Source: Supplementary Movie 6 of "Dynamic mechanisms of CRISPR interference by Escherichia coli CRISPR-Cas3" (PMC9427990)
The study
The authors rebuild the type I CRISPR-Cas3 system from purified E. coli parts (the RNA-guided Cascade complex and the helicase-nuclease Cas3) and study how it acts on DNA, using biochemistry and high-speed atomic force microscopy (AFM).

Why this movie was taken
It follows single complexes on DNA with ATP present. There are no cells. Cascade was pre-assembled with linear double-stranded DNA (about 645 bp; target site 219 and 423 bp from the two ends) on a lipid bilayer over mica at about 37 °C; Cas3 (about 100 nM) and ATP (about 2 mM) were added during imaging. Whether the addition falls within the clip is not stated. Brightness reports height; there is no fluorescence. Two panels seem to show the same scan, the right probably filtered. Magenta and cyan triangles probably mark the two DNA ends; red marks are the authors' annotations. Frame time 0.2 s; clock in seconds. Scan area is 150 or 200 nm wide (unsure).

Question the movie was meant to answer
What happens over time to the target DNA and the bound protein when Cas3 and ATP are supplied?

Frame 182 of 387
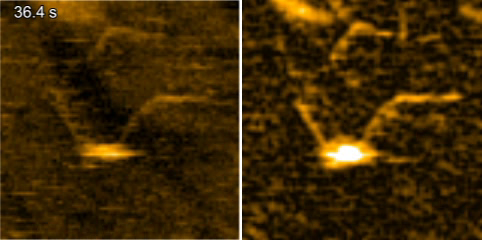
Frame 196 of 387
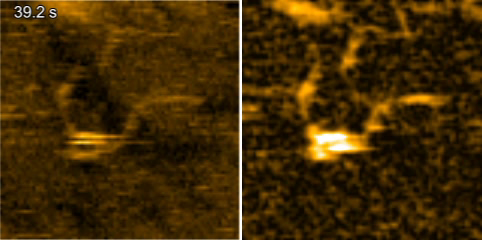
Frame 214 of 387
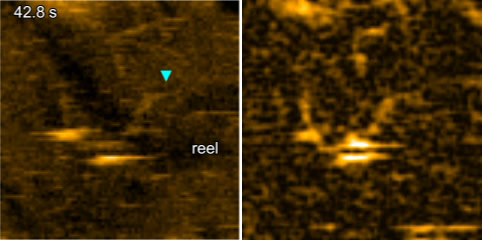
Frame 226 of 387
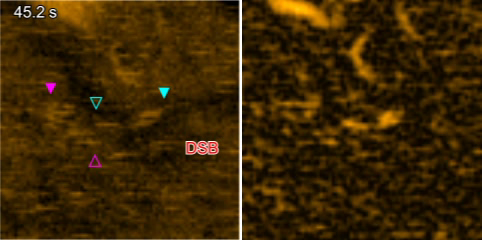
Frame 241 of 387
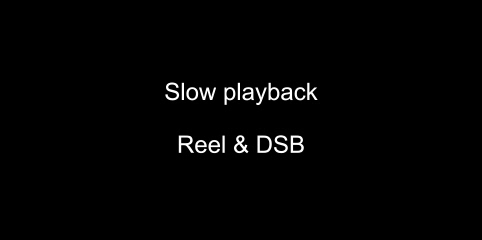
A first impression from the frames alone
The shortened arm ends at a thickening that was already there: fold-back is a rival to reeling. Seen: a thick, tall segment lies beside the arm's bend at 41.8-42.4 s. The outer segment then disappears, and the remaining stub ends in a bright thickened tip at about the same place at 43.4 and 43.8 s. The visible path falls to about half. Inference: if the outer half folded back on the inner half, it would give a half-length arm, a thicker stub and a longer hook once it opened at 44.4 s, with no DNA passing through Cas3. A small body such as Cas3 moving out along the arm could also make the thickening. Reeling by Cas3 held at Cascade predicts a stub of normal duplex thickness, with the missing DNA at the protein. The notes mention the thickening only as a possible kink and do not test fold-back as the cause of the shortening.

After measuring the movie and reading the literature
Shortened DNA arm shows no doubled-back half
When the long DNA arm shrinks just before it is cut, what remains in this one event is no thicker than the arm was before, so the missing half is probably not lying folded on top of it, although one frame of another movie does show a briefly thickened stub.

A Cascade complex sits on a DNA molecule, and about 2 s before the cut its long arm shrinks to well under its former visible length. The authors call this reeling. The first reader saw a thick spot on the arm and asked whether the outer half might have folded back on the inner half.

Two things remain untested. No matched control without ATP was available, and the missing DNA could not be followed to the protein, whose apparent volume swings too widely. The cause of the shortening is therefore inferred.

The shortening is real. Outside the protein the arm falls from about 88 nm to about 25-35 nm, and the authors' end marker moves in with it. The end mostly retreats inward scan by scan over about 1 s.

The thickening is not a distinct object. Arm height always varies along its length; the peaks at 41.8-42.4 s lie inside the range of 49 earlier scans, and their position jumps. The filtered panel blends neighbouring scans, so a moving end can look thick there.

Fold-back predicts a stub with twice the material. In this one event, the mean area of 8 stub scans was 249 against 283 before. A synthetic second duplex gave 399-567 depending on its distance, and no mean of 8 such scans was as low as the stub. Four of 8 stub scans were above the earlier mean, none near double. Visible arm volume fell from 23 to 4-9, with 12.6 at frame 222, instead of being conserved.

Some measurements go the other way. In Movie 7 one of three stub scans, at 46.0 s, has area 1012 against 472-675 before; the next two measured are ordinary. Brief folding or bunching there is not excluded. In Movie 5 both stub scans are ordinary. In Movie 6, stub height relative to a separate strand is only 0.63-0.69 of before, which argues against doubling but also against an exactly unchanged duplex; that reference is unsteady. Scans are few, not independent, and stub ends were placed by hand.

The result fits reeling, at about 110 bp/s, close to reviewed Cas3 speeds (inference). It does not exclude DNA lifting off a surface chosen for mobility.

Supplementary Fig. 20 already plots this shortening. Supplementary Fig. 18 measures DNA height only for nicks, and fold-back is not tested in what I read. The finding is a fair rival that measurement makes unlikely for this event; the remaining result is ordinary.

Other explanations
1. Outer half folded flat on the inner half in Movie 6 (about 5%). For: length halves; bright tip in filtered scans; one Movie 7 stub scan is nearly twice the earlier mean area, so brief folding or bunching there is not excluded. Against: no doubling in the 8-scan mean, even for strands 7.5 nm apart; volume not conserved; a tight hairpin is costly for DNA of persistence length about 50 nm (established knowledge). A fold lasting one or two scans is not excluded: frame 212 has a thick last 15 nm (area 263 against 78 and 146 in the scans on either side).
2. Outer half lifts out of the imaged plane or moves too fast to image (about 18%). For: the surface was chosen to make DNA mobile; volume rises again at frame 222. Against: orderly retreat. No test available.
3. Loss from the free end inward (about 6%). For: mass disappears. Against: the Movie 5 arm regains its length.
4. Cas3 moving outward (about 4%). For: a bright patch. Against: patch height is in the earlier range and its position does not move steadily outward.

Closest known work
PMC9427990 (source, opened): same shortening, plotted and called reeling; lacks a cross-section or volume test and a fold-back rival in what I read. PMC7074321 (Cas3 review, opened at matching passages): Cas3 staying with Cascade while DNA is reeled or looped, 89-316 bp/s; same proposed mechanism, other methods. PMC4267637 (abstract only): AFM persistence length 56 nm; no Cas3. PMC5681550 (abstract only): high-speed AFM of Cas9; no reeling. Primary papers cited in the review (Redding 2015, Loeff 2018) did not turn up in my searches. Left as new: only the negative fold-back check.

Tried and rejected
Right panel for measurement: blends scans. Protein volume as a test for incoming DNA: fluctuates too much. Normalising to the separate strand: reference unsteady between two tracings. Movie 5 empty-ground area: noisy, 49 ± 117. First lengths in a check used a 150 nm scan; replaced. Outer-half average of earlier scans in a check: the fixed end point often overran the tip. Slow replay: repeated scans, not counted. My earlier statement that Movie 7 is too crowded to measure was wrong; it is now measured.

